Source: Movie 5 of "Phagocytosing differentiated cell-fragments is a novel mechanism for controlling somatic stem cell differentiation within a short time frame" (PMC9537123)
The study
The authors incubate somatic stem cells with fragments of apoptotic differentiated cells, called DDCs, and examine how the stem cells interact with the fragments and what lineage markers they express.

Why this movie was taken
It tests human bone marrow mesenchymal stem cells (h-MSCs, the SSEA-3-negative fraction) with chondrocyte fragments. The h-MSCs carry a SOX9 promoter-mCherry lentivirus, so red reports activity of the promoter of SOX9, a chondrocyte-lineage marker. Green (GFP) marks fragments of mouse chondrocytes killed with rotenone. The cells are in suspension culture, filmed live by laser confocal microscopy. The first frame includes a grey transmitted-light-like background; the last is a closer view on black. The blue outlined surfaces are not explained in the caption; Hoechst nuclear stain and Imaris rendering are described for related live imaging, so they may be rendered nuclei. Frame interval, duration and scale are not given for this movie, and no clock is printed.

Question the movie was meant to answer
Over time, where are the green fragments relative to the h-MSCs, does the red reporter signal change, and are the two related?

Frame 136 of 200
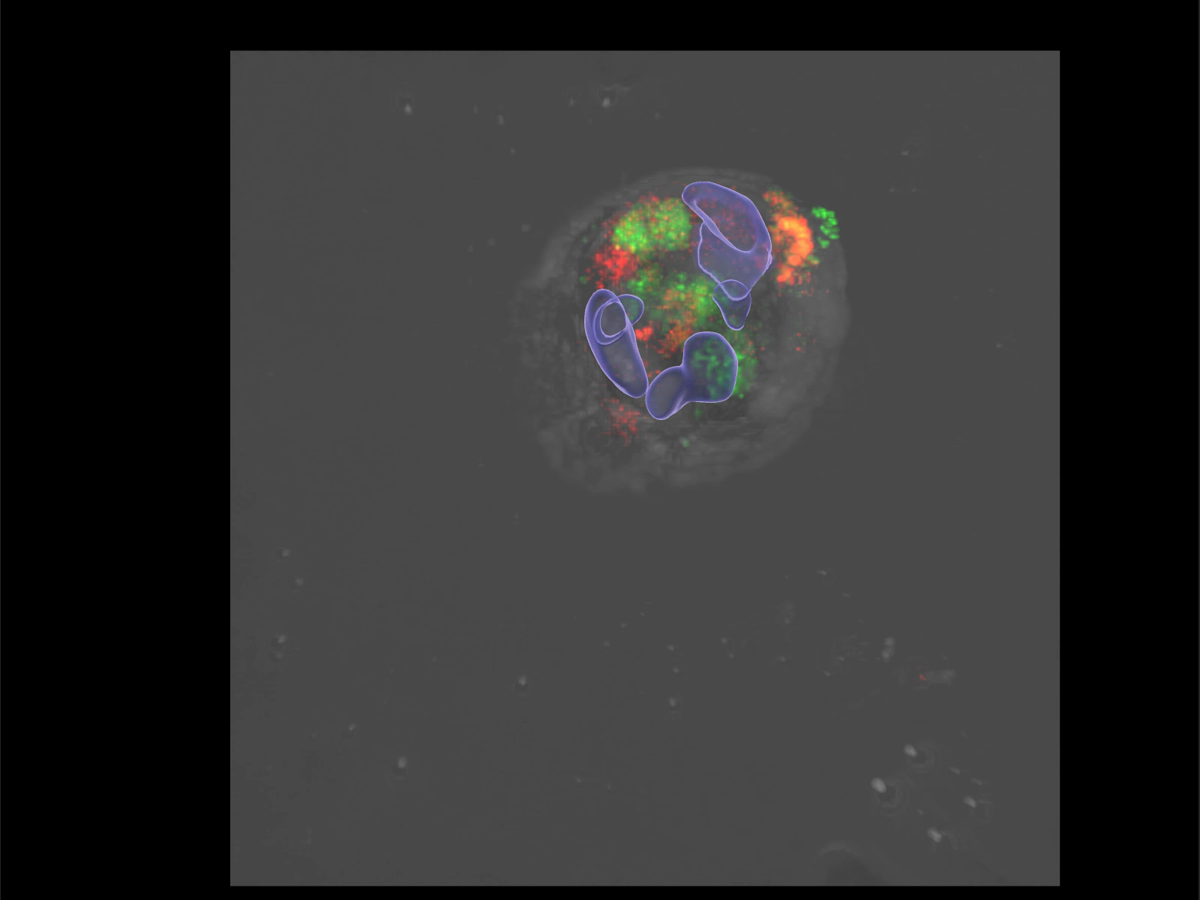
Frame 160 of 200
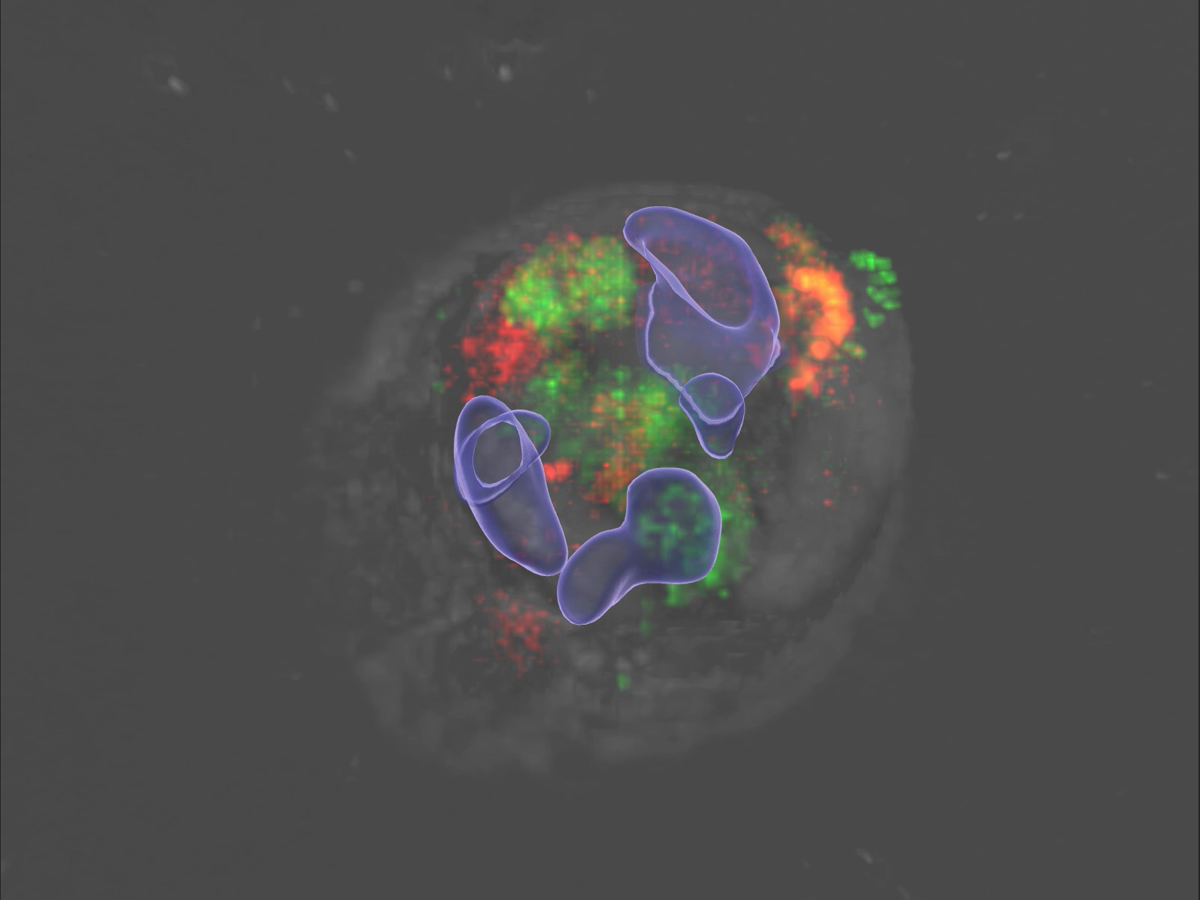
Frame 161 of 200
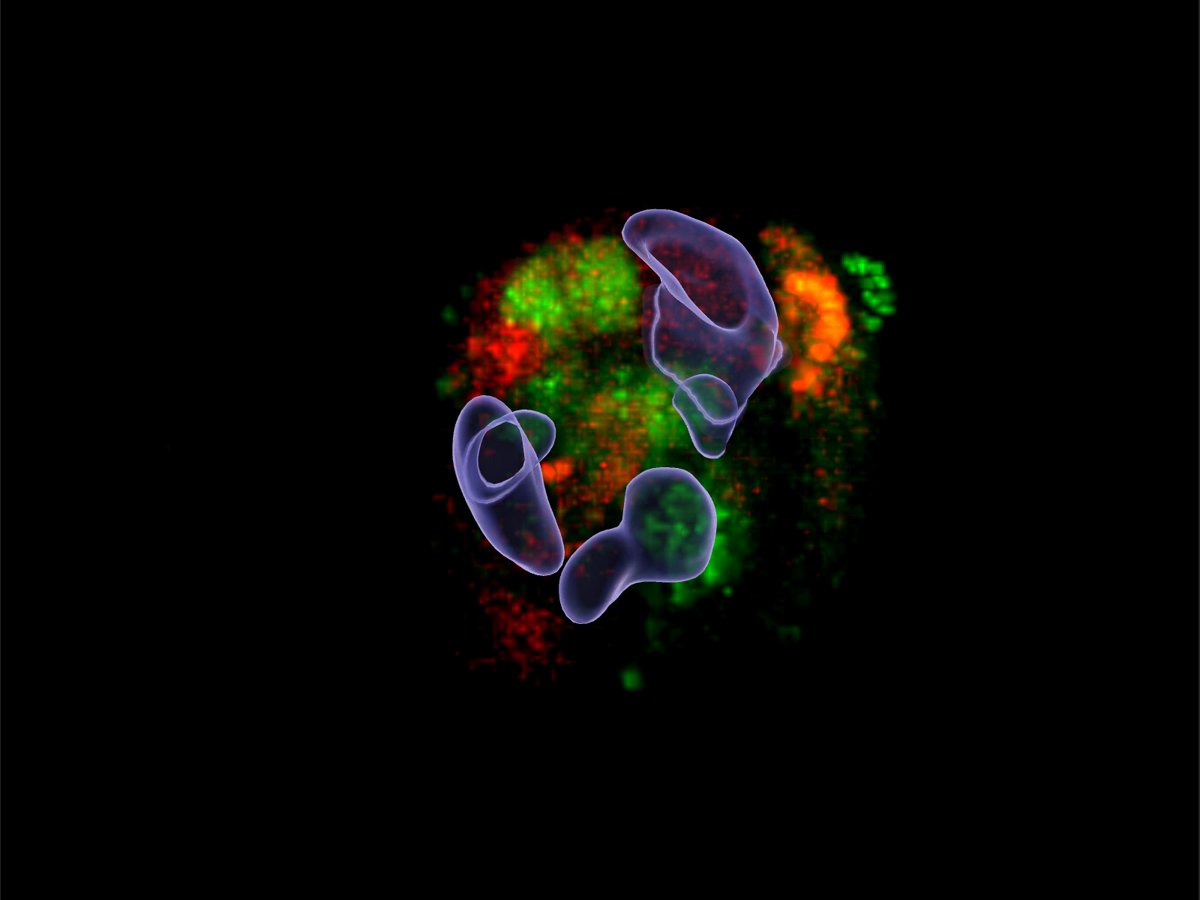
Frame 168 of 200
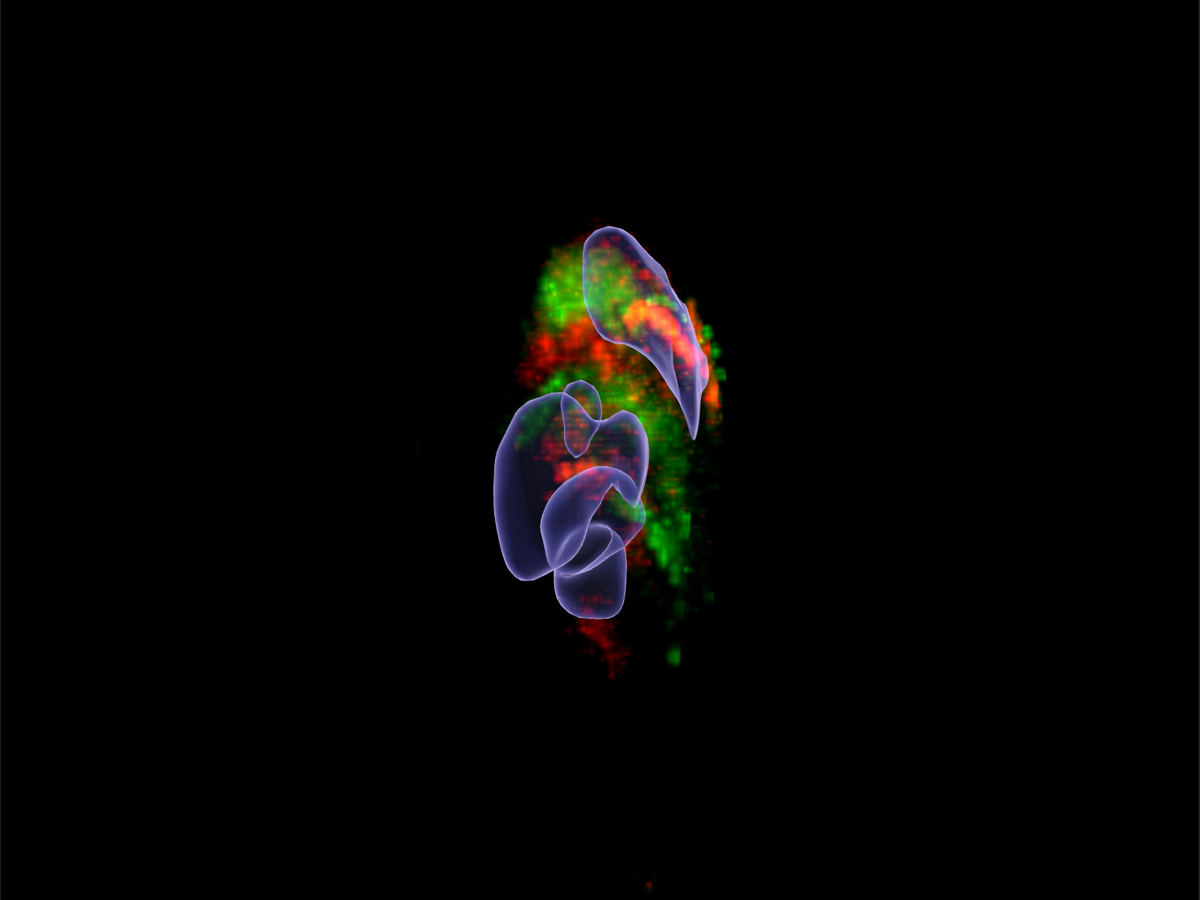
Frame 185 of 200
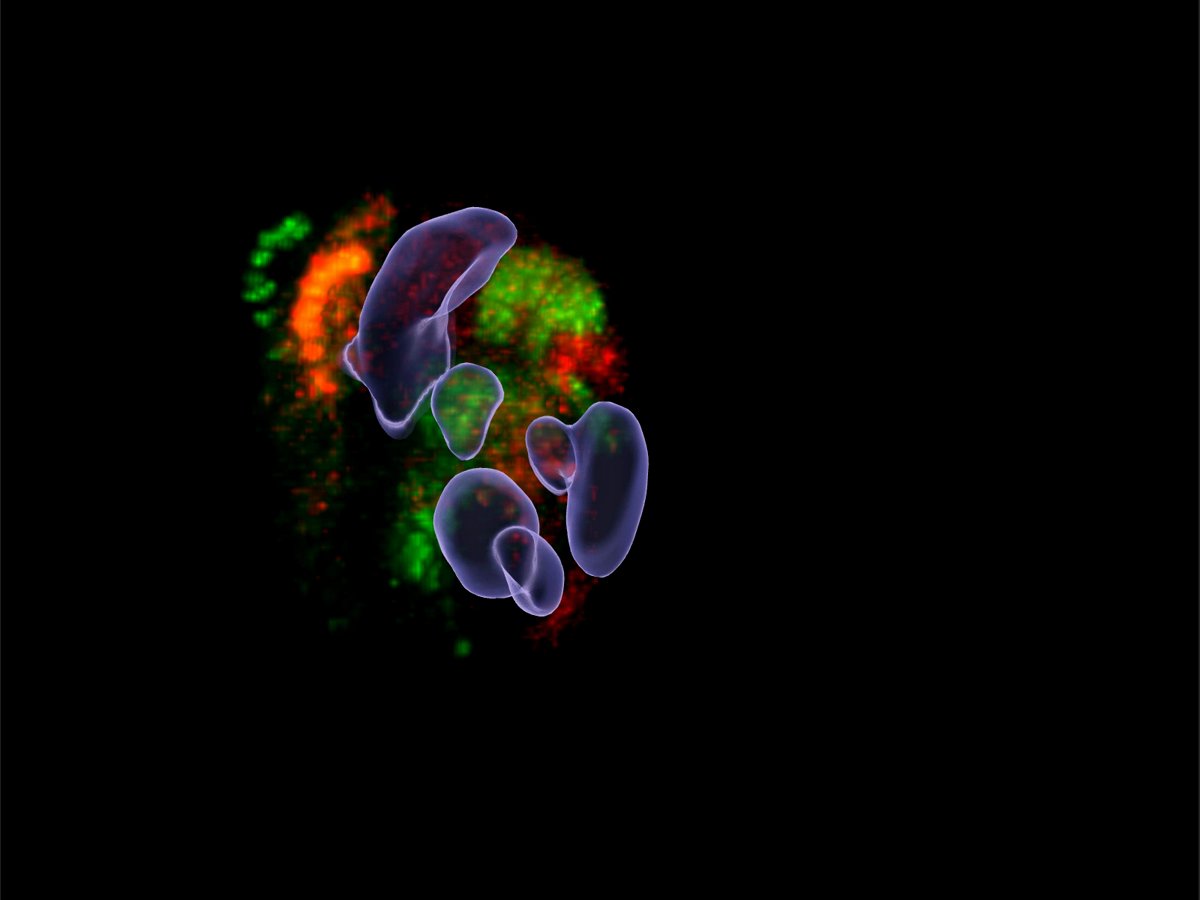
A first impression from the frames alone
The rim mass and the GFP bead row may be two small objects smeared by rotation during the z-stack. Seen: at 120 the signal at the upper rim forms oblique, comb-like streaks. At 126 there is one compact spot, at 131 a thin crescent, and at 136 a broad arc of similar granules. The outer GFP pieces form a row of similar rounded beads roughly parallel to that arc. In side views (168, 171) the dual-signal band runs diagonally, so height in the field changes with depth, and the slanted upper nucleus runs roughly parallel to it. In 192 the beads extend along the depth axis. Free fragments also appear as repeated streaks (131). Inference: if the suspended aggregate turned while slices were collected, one spot would be recorded once per slice along an arc, and two spots would give roughly concentric arcs. This revises my reading of the mass as a deposit turning into view or as vesicles curved around a vacuole. It would also mean the growth of the mass is not reporter synthesis, and that bead number is not fragment number. A real string of phagosomes remains possible.

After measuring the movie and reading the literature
Bead chain may be one smeared fragment
The row of green beads and orange arc at the edge of one cell cluster may be one or two objects recorded again in successive focal slices as that edge moved, so the beads should not be counted as separate engulfed fragments until the raw slices are checked.

What would decide this cannot be run here: the raw slices are not released, and there is no second stack scanned the other way. One specific mechanism, rigid turning of the whole cluster, came out against. What follows concerns one cluster in one final stack.

At the last time point the cluster of stem cells carries an orange arc, where reporter red and fragment green coincide, with a row of green beads outside it. The paper's 24 h arrowhead marks this arc. Is it many engulfed fragments, or one or two objects seen repeatedly?

The movie's closing turntable let me recover depth. Ten beads are staggered in depth, in the same order in 7 of 7 camera fits. In the brighter half, 7 of 13 sampled depths hold a single green maximum and the rest two. Beads simulated at the measured depths gave 8 of 13; equally bright beads at random depths gave 1-2 of 13. So beads are not crowded into shared slices there. A real string lying diagonally would look the same. In the dimmer half up to nine maxima appear per depth and nothing can be counted.

The best support is elsewhere. In Movie 2, groups of red spots outside cells are drawn-out chains in 87 of 149 cases, against 2-16% of random groups. A drifting particle caught in successive slices would do that, though I infer it from shape. Movie 6 gives only 34 of 197, and Movie 4 none in 12 frames viewed.

Several measurements count against smearing. Spacing is not significantly regular (p = 0.08), and I could not find the slice interval independently. Brightness does not follow one focus profile. The bead-to-mass offset is steady at only 6 of 11 depths. Interior rotation is -0.0002 rad per px against 0.0033 at the rim; red alone goes the opposite way, green alone the expected way. The method detects imposed rotation at half strength. Local sliding or tumbling of the rim is possible but untested.

For biology: until the slices are seen, bead number should not be read as fragment number. The projected orange area is 2.1 times the largest slice, so its size overstates the deposit. Reporter synthesis is not excluded: whole-frame orange area fluctuates overall but mostly rises after frame 120. The patch is both red and green within slices, so it is not shown to be false.

Drift of suspended cells during slow stacks is known (PMC11536124). I rate smearing at about 65% and a real chain at about 25%: a probable imaging artefact in a published panel, not a new biological finding.

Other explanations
1. Real curved string of fragments or phagosomes lying diagonally in depth beside a truly curved deposit: about 25%. Gives the same one-bead-per-depth result. For: still interior, p = 0.08 spacing, nucleus and mass share the slant. Against: similar chains occur in free debris.
2. Rigid in-plane rotation of the whole cluster (the reader's mechanism, a subset of smearing): about 10%. Interior rotation, all channels x<180: -0.0002 rad/px (95% CI -0.0006 to 0.0002); red alone -0.0011 (-0.0018 to -0.0004), opposite sign; green alone +0.0005 (0 to 0.0012), right sign; rim alone 0.0033 (0.0009 to 0.0053). Imposed 0.002 and 0.004 raised the interior estimate by 0.0010 and 0.0020; the control started from the measured volume, so compensation by real shape is possible, and the negative-sign control was not completed.
3. Two smeared objects rather than one: within the smearing estimate, roughly a third of it.
4. Rendering or video artefact alone: about 5%; positions are consistent through the turntable.
5. Reporter synthesis adding to the apparent growth: not excluded. From frame 120 on the orange area mostly rises (64, 164, 207, 151, 501).

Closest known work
PMC11536124 (opened): nearest. States that sample drift precludes systematic 3D imaging of suspended cells unless fixed, attached or imaged fast. Same: the general cause. Left as new: only the application to this panel, not a new phenomenon.
PMC9537123 (opened): source; uses the panel without mentioning motion in the passages read.
PMC10338466 (abstract opening only): immobilising organoids for blur-free imaging; different system.
PMC11983611 (abstract opening only): Muse-cell phagocytosis review; nothing on this in the part seen.

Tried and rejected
Slice interval from texture periodicity: no usable peak near 10.9 px. Stiff camera models. Whole-cluster rotation. My earlier wording of essentially one bead at each depth: narrowed to 7 of 13 bright-half depths. My earlier 8-10 px steps for Movie 2 chains: withdrawn; the two measured in frame 1 have uneven steps of roughly 7-23 px. First bundle adjustment gave no output.

